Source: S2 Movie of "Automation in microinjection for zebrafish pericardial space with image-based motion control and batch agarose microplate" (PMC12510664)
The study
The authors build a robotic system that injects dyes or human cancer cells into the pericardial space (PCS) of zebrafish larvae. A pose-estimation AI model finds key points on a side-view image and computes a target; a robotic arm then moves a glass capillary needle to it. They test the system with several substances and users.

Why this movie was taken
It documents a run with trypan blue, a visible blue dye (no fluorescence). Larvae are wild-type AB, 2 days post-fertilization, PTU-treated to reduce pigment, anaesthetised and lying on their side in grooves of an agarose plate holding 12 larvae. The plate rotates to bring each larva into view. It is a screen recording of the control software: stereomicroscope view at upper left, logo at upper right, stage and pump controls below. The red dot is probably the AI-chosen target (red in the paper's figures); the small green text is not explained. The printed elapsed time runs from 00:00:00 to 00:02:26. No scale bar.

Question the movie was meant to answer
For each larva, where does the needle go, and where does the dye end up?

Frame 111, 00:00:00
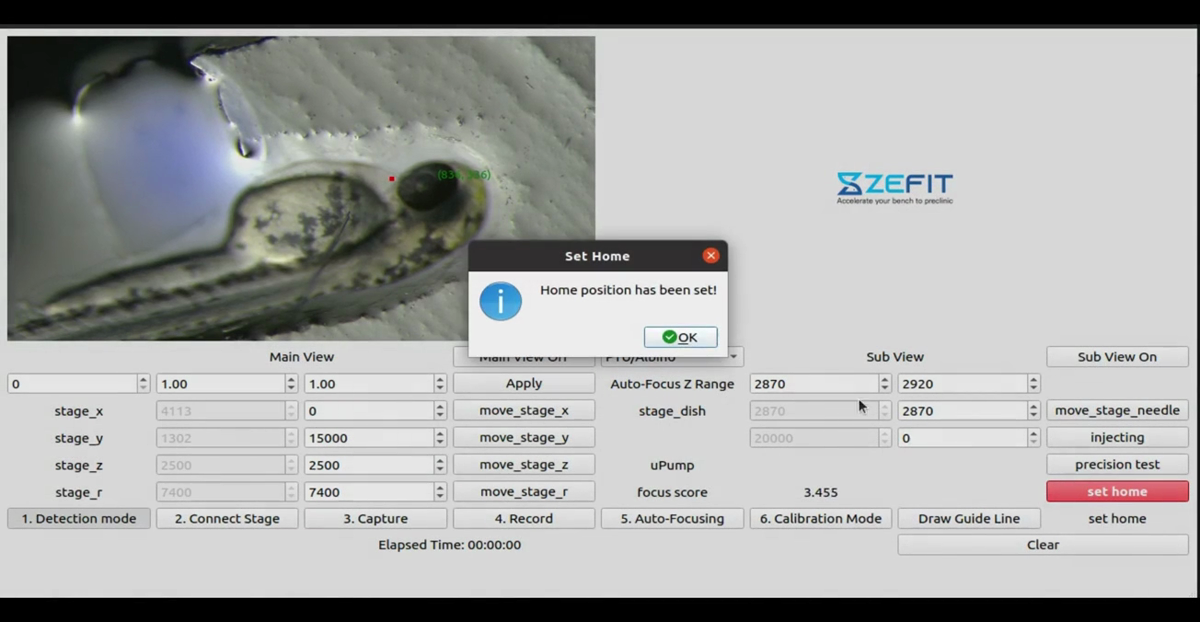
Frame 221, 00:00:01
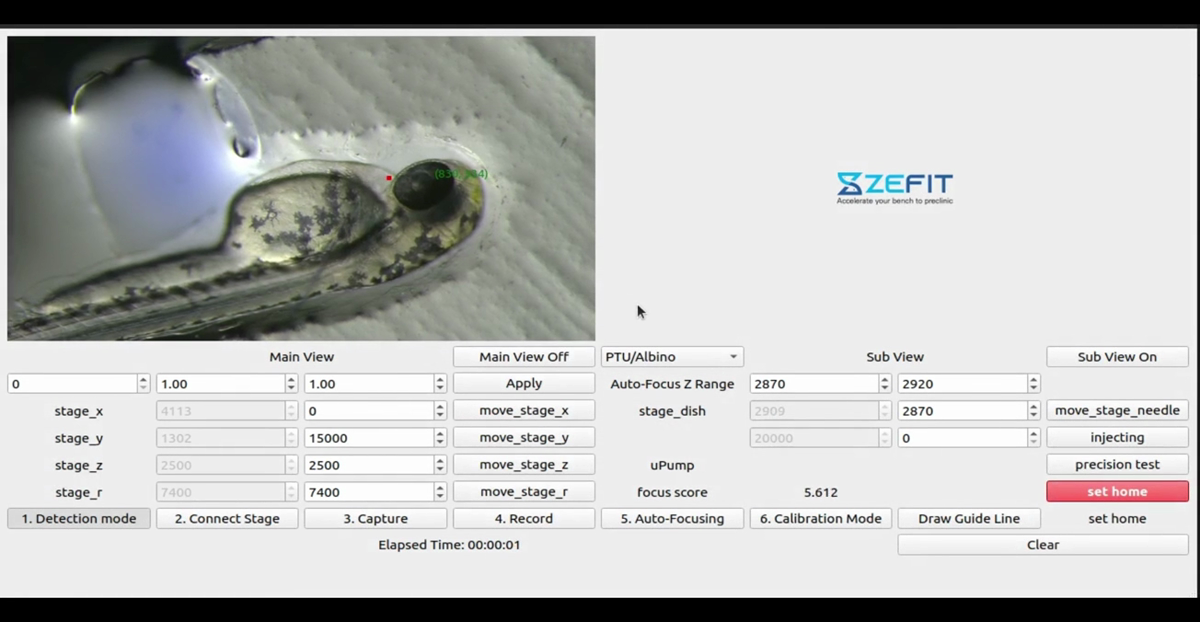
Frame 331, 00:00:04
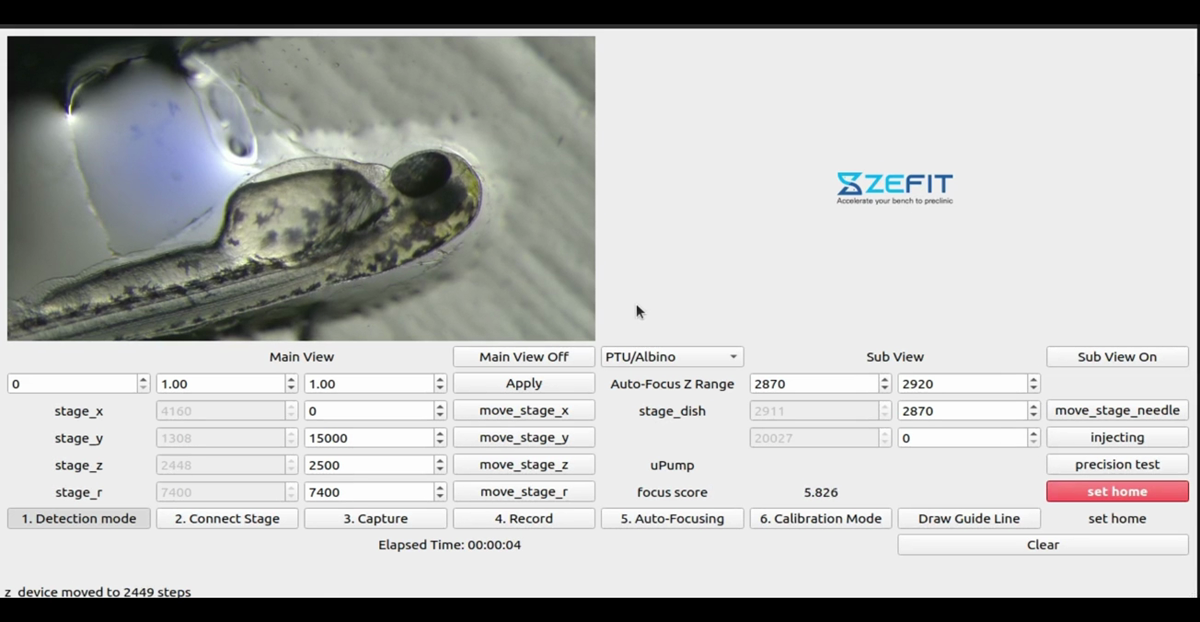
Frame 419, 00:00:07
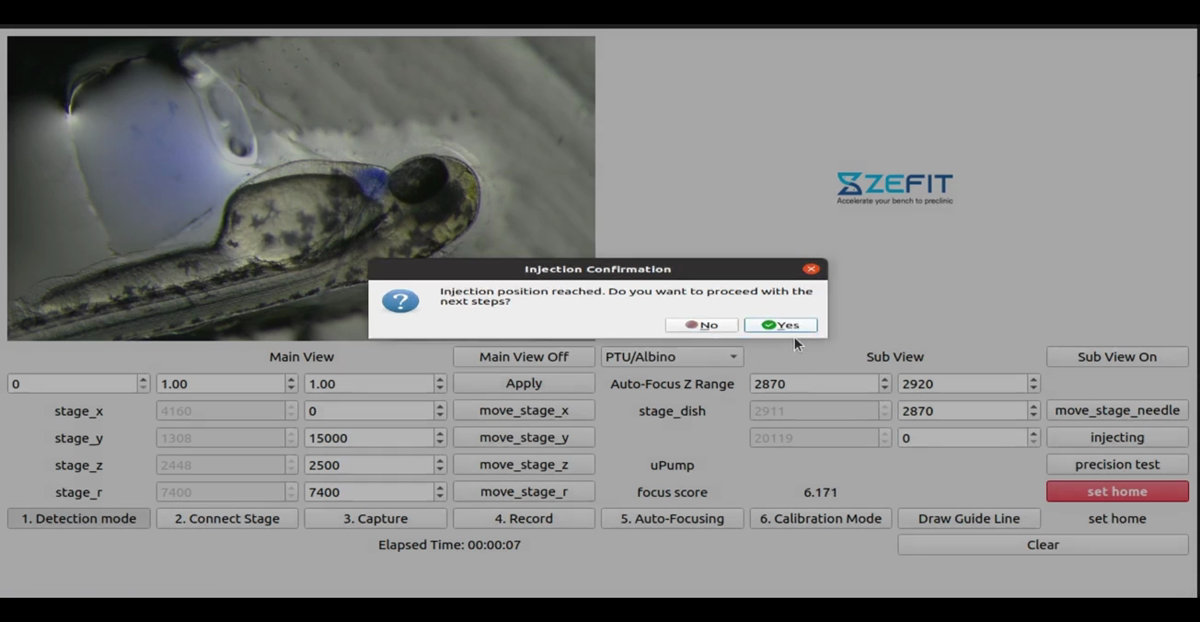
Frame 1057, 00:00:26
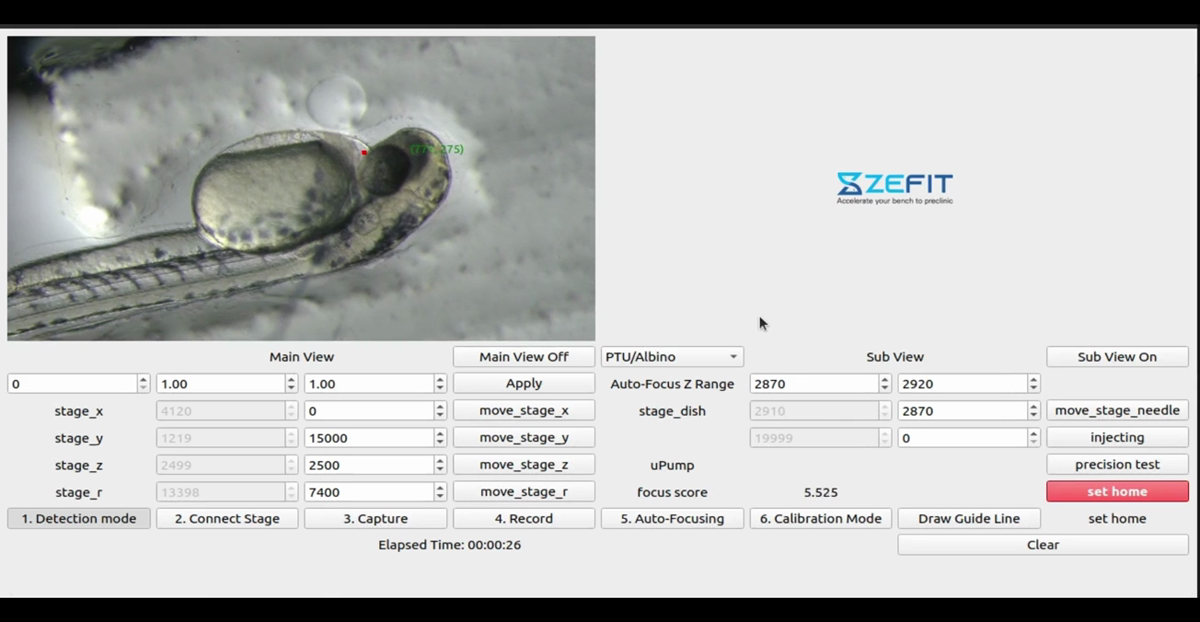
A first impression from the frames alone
In one larva the dye forms two lobes, with the denser one behind the usual pericardial position. Seen: by frame 1293 a denser trypan blue lobe lies behind the ventral front corner of the yolk and a paler one lies between yolk and eye. The other larvae in the sheets show mainly a single wedge in front of that corner. The two-lobed shape lasted about four seconds (00:00:30 to 00:00:34). Inference: the needle may have opened two compartments, the pericardial fold may drape over the yolk, or the dye may have passed through a communication between the pericardial space and the layer around the yolk. A lobe in the flowing common cardinal vein should wash toward the heart within seconds, so its persistence argues against that, unless flow had stopped. This matters because injected cells could follow the same two routes.

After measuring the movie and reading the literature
One injected larva: dye behind the heart cavity
In one of twelve robot-injected zebrafish larvae, about three quarters of the visible blue dye lay behind the fold that bounds the dye in the other eleven, in the clear layer between yolk and skin; how it got there was not tested.

In a two-day zebrafish larva the heart sits in a fluid-filled sac between eye and yolk. Behind it, under the skin over the yolk, lies another clear layer, where the great vein returns blood to the heart. The robot aims for the sac. In eleven of twelve larvae the blue wedge stays in front of a fold at the yolk's front corner, with 0-0.5% of the dye behind it; in the third larva about 75% lies behind. The folds were marked by hand and not blind, but the difference is plain in the pictures. The first reader's observation is confirmed, in one animal.

What cannot be tested comes first: there are no optical sections, no depth view of the needle tip and only about three seconds of follow-up. Both lobes appear within one 0.26 s step, so their order is unknown. The rear lobe then holds within 5%, while the front varies by 23%. Total dye is ordinary.

The reading I favour, at about 70%, is a split injection: the needle passes obliquely by the front of the yolk (Fig 6), and a breach or leak in the rear wall would put dye on both sides. The authors' outline of the space ends at the fold, with an orange-brown, blood-like layer behind it (Fig 10). Dye stays in front in 12 of 12 phenol red larvae and 11 of 11 successful FITC stills.

Several measurements do not favour this. A faint neck of dye joins the lobes in some frames, and the rear lobe falls slightly as the front rises, as one shared space might also give. The target looked ordinary, to within about 10 px, so no aiming error accounts for a breach. Yolk pigment hints that this larva is rolled. A single sac seen at an odd angle therefore keeps about 20%. A natural passage is unlikely, because 0 of 23 other dye-injected larvae show rear dye.

Whether the rear layer is vein or the tissue beside it is open. The reader argued that persistence excludes flowing blood; it excludes only brisk flow. A rust-coloured patch at the same place in S5 could be pooled blood or injected cells.

The passages of the paper that I read do not mention the event. By their wording a larva with any material in the sac counts as a success, so a divided dose would go unseen; that is inference. The nearest work I opened injects the duct of Cuvier on purpose (PMC13055049). What is left as new is one example, so interest is low.

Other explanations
1. One continuous pericardial lumen draped over the yolk, seen at a different body roll: about 20%. For: faint neck of dye, rear/front trade-off, low-lying yolk pigment in L3. Against: rear lobe steady while the front varies; fixed edge at the fold; 0 of 23 other dye-injected larvae in two movies show it. Roll was not measured.
2. Natural communication between the pericardial space and the yolk layer: about 5%. Against: the same 23 larvae, many with as much dye.
3. Other (needle deflection or wrong depth delivering directly to the rear layer first, dye on or outside the skin): about 5%. The lobe lies inside the skin outline and moves with the larva, against dye outside.
Sub-question, which rear compartment: brisk venous flow is disfavoured, because nothing washed out in about 3.3 s; slow or stopped flow is not. Texture motion behind the lobe (2.6-2.7) exceeds yolk (1.5) and agarose (0.9), but gives no direction. Within the lobe area it fell from 3.9 before dye to 2.4 after, either because dye hides contrast or because flow slowed.
Wrong target: not supported. Dot-to-fold 34 px in L3 against 28-59 px in the others, but dot and fold were read in different frames, between which the stage moves; in one frame (1054) L3's distance is about 44 px, so the error is about 10 px.

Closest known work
Nearest opened: PMC13055049 (passages), robot injection at 2 dpf into the duct of Cuvier, a broad blood conduit on the yolk draining to the heart. Same: the likely rear compartment. Different: deliberate, not a split with the pericardial space. Left as new: one example of an intended pericardial dose lying mostly behind the fold.
PMC12510664 (source; passages and figures): same movie, yes/no score, split not mentioned in the passages read.
PMC8967825 (passages): zebrafish pericardium as a sac around the cardiac cavity; supports a bounded sac, no injection.
PMC8551382 (pericardial injection; search result only): not opened.
That injections can leak or miss is general practice knowledge, not tested here.

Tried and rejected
Fill order: unresolved at 0.26 s spacing. Transfer between lobes: correlation -0.29 on about 10 frames, neither shown nor excluded. Larger dose: rejected. Wrong AI target: not supported, with about 10 px error. Heartbeat maps per larva: contaminated by stage and focus shifts, so heartbeat as the cause of front variation is inferred. Blood flow: no direction obtained. Rust-coloured patch in S5: not checked before injection; it may be blood or the injected cells. If cells, S5 would contain rear-compartment injectate and the rarity would hold for dyes only. Body roll: not measured. Nine literature searches found no report of this split.

